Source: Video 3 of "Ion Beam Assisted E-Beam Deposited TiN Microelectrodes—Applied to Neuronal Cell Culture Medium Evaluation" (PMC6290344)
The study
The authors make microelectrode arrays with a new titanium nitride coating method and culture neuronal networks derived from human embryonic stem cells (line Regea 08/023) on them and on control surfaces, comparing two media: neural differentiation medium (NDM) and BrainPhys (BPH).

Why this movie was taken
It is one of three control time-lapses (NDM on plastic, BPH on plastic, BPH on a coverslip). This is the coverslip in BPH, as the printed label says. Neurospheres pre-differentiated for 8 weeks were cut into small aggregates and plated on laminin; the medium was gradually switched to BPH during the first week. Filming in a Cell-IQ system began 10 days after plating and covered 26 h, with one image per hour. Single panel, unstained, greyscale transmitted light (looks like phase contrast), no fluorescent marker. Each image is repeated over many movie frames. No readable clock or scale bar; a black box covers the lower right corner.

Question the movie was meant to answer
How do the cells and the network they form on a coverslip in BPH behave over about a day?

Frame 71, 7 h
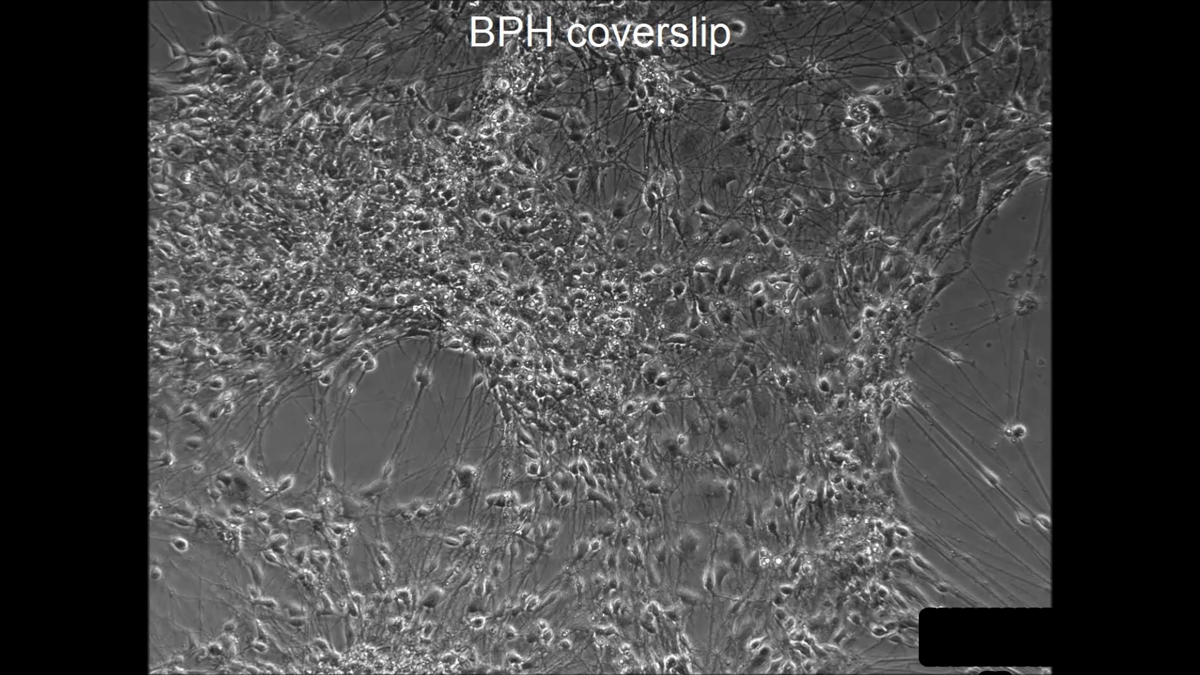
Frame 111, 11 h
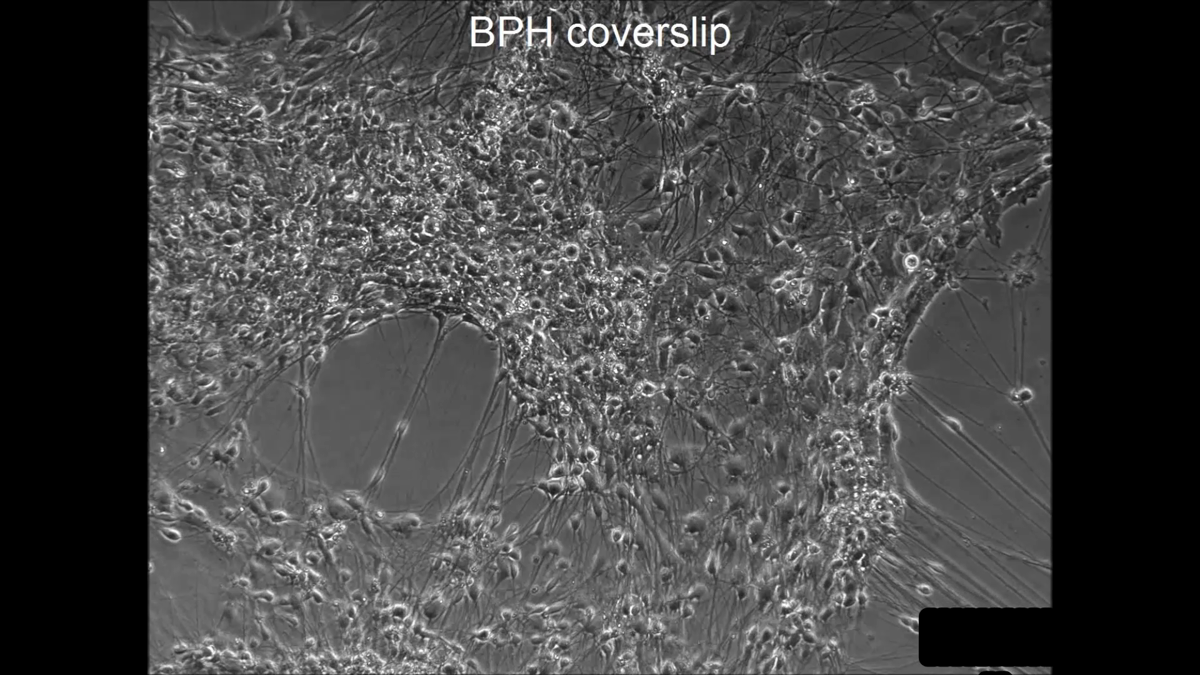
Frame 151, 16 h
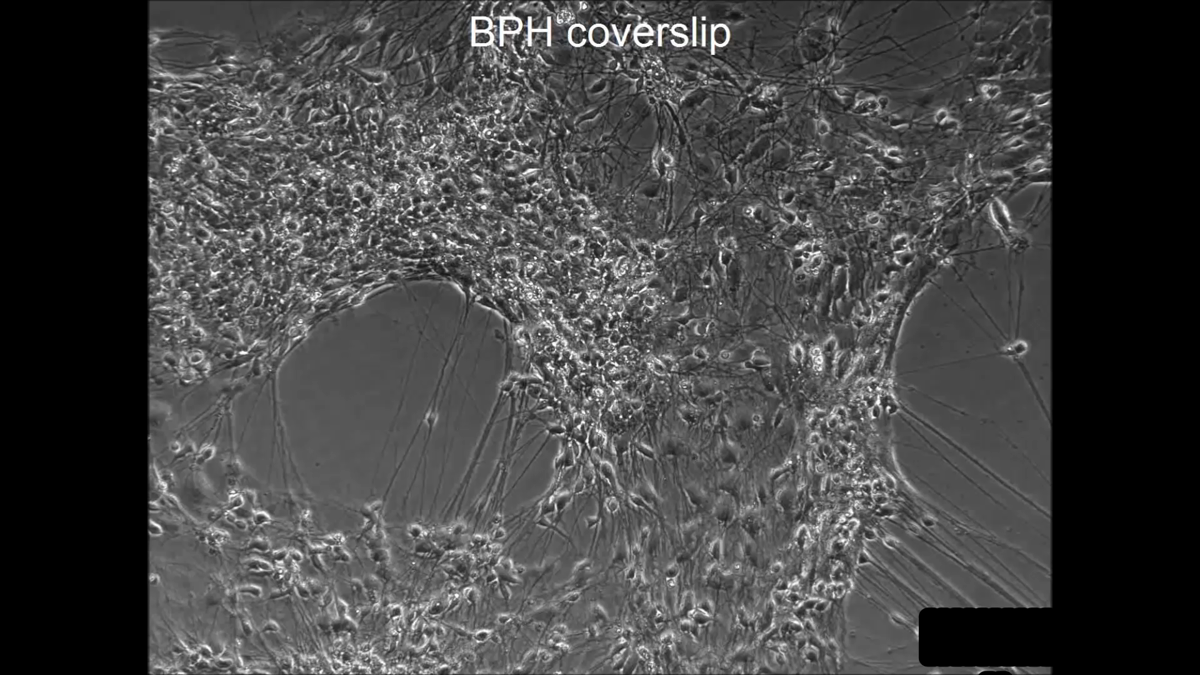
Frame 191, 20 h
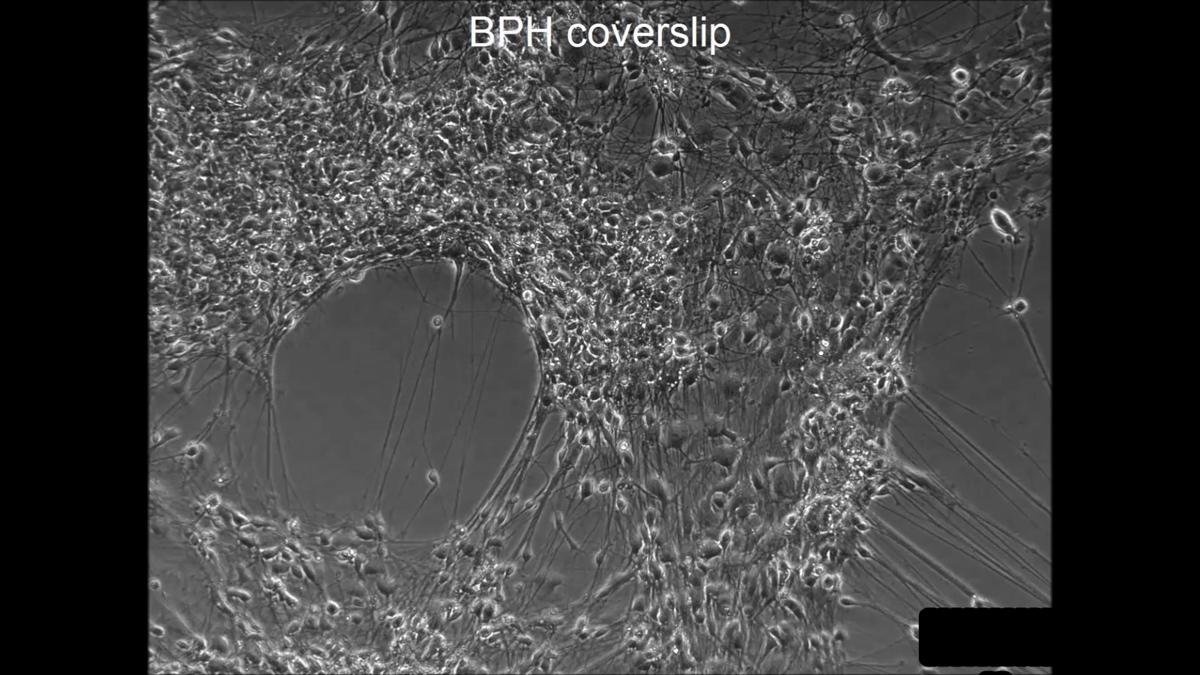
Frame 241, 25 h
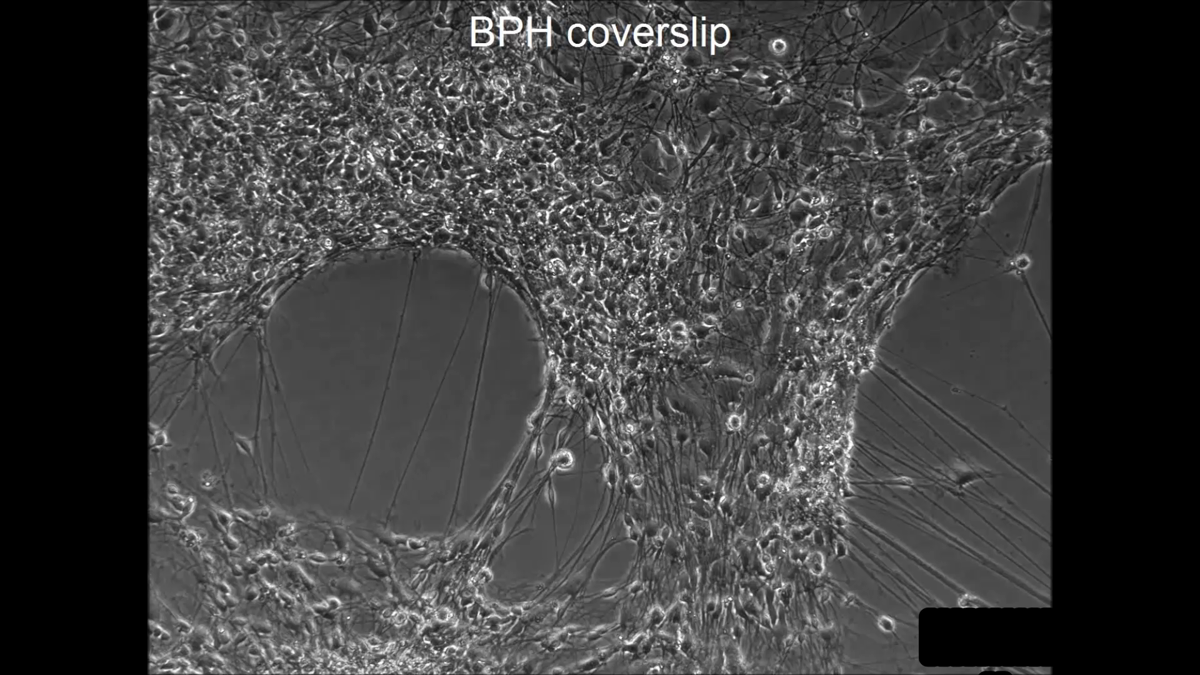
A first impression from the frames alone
Newly exposed substrate is not recolonised and looks clean. Seen: from about 7 h to 26 h the opening stays smooth apart from suspended cables and a few loose or cable-borne cells. The margin retreats or holds, and no broad lamella or migrating file of cells re-enters. No obvious carpet of cell remnants is left behind. Established: many adherent sheets, including glial ones, send protrusions into free adhesive substrate. Inference: the surface may no longer be adhesive. The contracting sheet may have peeled laminin off the glass and carried it along, or the coating may have been poor there. Alternatively, line tension at the edge suppresses protrusion. The notes treat laminin as a fixed grip and do not consider that the coat itself may move.

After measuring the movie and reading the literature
Retracting neural mat leaves nearly clean glass
In one film, as a sheet of human stem-cell-derived neural cells pulls back on a glass coverslip, the one large hole it opens is not refilled in the remaining 19 hours, but one flat cell does leave another edge of the sheet and nothing in the film tells whether the surface has lost its glue.

What cannot be tested comes first: the film has no laminin label, no force measurement and no added cells, so why the ground stays empty is not shown. The two other movies have no retracting edge, so all of this rests on one opening in one film.

On this coverslip a dense mat of human stem-cell-derived neural cells pulls back and a round hole opens beneath an arch of tissue. The first reader noted that the bared ground is not reoccupied and looks clean, and suggested the laminin coat may have left with the cells.

The core is there, in 1 of 1 large opening. The masked hole grows from about 8,900 px at 7 h to 52,000 px at 26 h, its upper edge retreating about 7 px per hour. A stricter mask shows the largest clear patch shrinking slightly at the end as cables divide it. The centre is never refilled. In its window 16% of once-bare pixels end up covered, mostly by cables, a side strand and margins. Ground bared early and late has the same median fine contrast as long-bare ground. Added artificial residue would be detected at about 5% of cell contrast but not at 2%.

The wider claim, a smooth margin without re-entry throughout, fails. At the right margin, where 41% of once-bare pixels end covered by cables and cells, one flat fan-shaped cell with one spindle cell behind it extends from about 19 h, separates by about 23 h and settles 90-100 px out. It may ride cables, so it does not prove the glass adhesive. The lower edge of the hole seems to creep in by 10-20 px late. The arch edge has a fringe of fine processes from about 17 h; these may be protrusions, or retraction fibres left behind, and the movie does not separate the two.

The simplest account is contraction: tension beats grip. Similar holes open in contractile smooth-muscle sheets on coated glass (PMC10008632), the nearest paper opened. Coating failure is a serious rival: neurons on adsorbed polylysine reaggregate and the authors suspect an unstable layer (PMC10320290), and here plastic in the same medium stays covered. Cells had occupied this ground at 0-4 h, which shows adhesion then, not later. Peeling of laminin is possible but has no specific support.

The paper already reports this movie as substantial retraction on coverslips, and Figure 5k shows a similar clear opening. What remains is a modest detail. A laminin stain after filming, with fresh cells added, would decide.

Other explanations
1. Sheet peels laminin off and carries it away (about 0.12). For: ground clean to the detection limit, which equally fits simple detachment. Against: little; the fine edge processes are not shown to touch glass, and the one flat cell may ride cables. Untested.
2. Coating poor or degraded in place (about 0.25). For: retraction on coverslip but not on plastic in the same medium; control plate had laminin alone, MEAs PEI plus laminin. Against: cells and processes occupied this ground at 0-4 h; PEI-laminin MEAs also retracted.
3. Edge line tension suppressing protrusion: may add to the main account; cannot be separated, because the fringe could be protrusions or retraction fibres.
4. Artefact of focus, drift, mask or compression (<0.05 for the emptiness): cables and edges stay sharp, speck fixed late. Compression and mask do limit the cleanliness and area figures.

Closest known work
Nearest: PMC10008632 (opened, passages): smooth muscle sheets on fibronectin-coated glass open holes by contraction, retract and dewet; blebbistatin reduces detachment. Same mechanics; different cells and coating. PMC6290344 (source): same movie, retraction reported, lack of re-entry not. PMC10320290 (opened, passages): neurons on adsorbed polylysine glass reaggregate from about a week into clusters joined by bundles; authors hypothesise an unstable layer. Different coating; cleared ground not followed in passages read. PMC12465337 (opened, passages): more soma clustering in BrainPhys Imaging medium and at high density; no holes in passages read. PMC13493967 (opened, passages): coating comparison, no match in passages read. PMC5478281 (search abstract only): axon tension and zippering. Left as new: only that one opening in one film stayed unfilled for 19 h with no residue above about 5% of cell contrast in its centre.

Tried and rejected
Tile flow had matching error about 0.9 and was not used. Automatic speck search returned mostly cell texture; one speck was usable, from 201 on. Speck counts per area were ruled by cables and compression blocks: 36.7 and 88.9 per 10,000 px in arch and right ground at 251, nominally cleaner in the arch, not relied on. NDM has equally smooth background windows, so smoothness is not a sign of lost coating. Withdrawn from my first draft: 'monotonic' widening (a check has a dip), and reading the edge fringe as proven protrusion. Searches for ECM peeling and active dewetting gave no close match by title or opening.

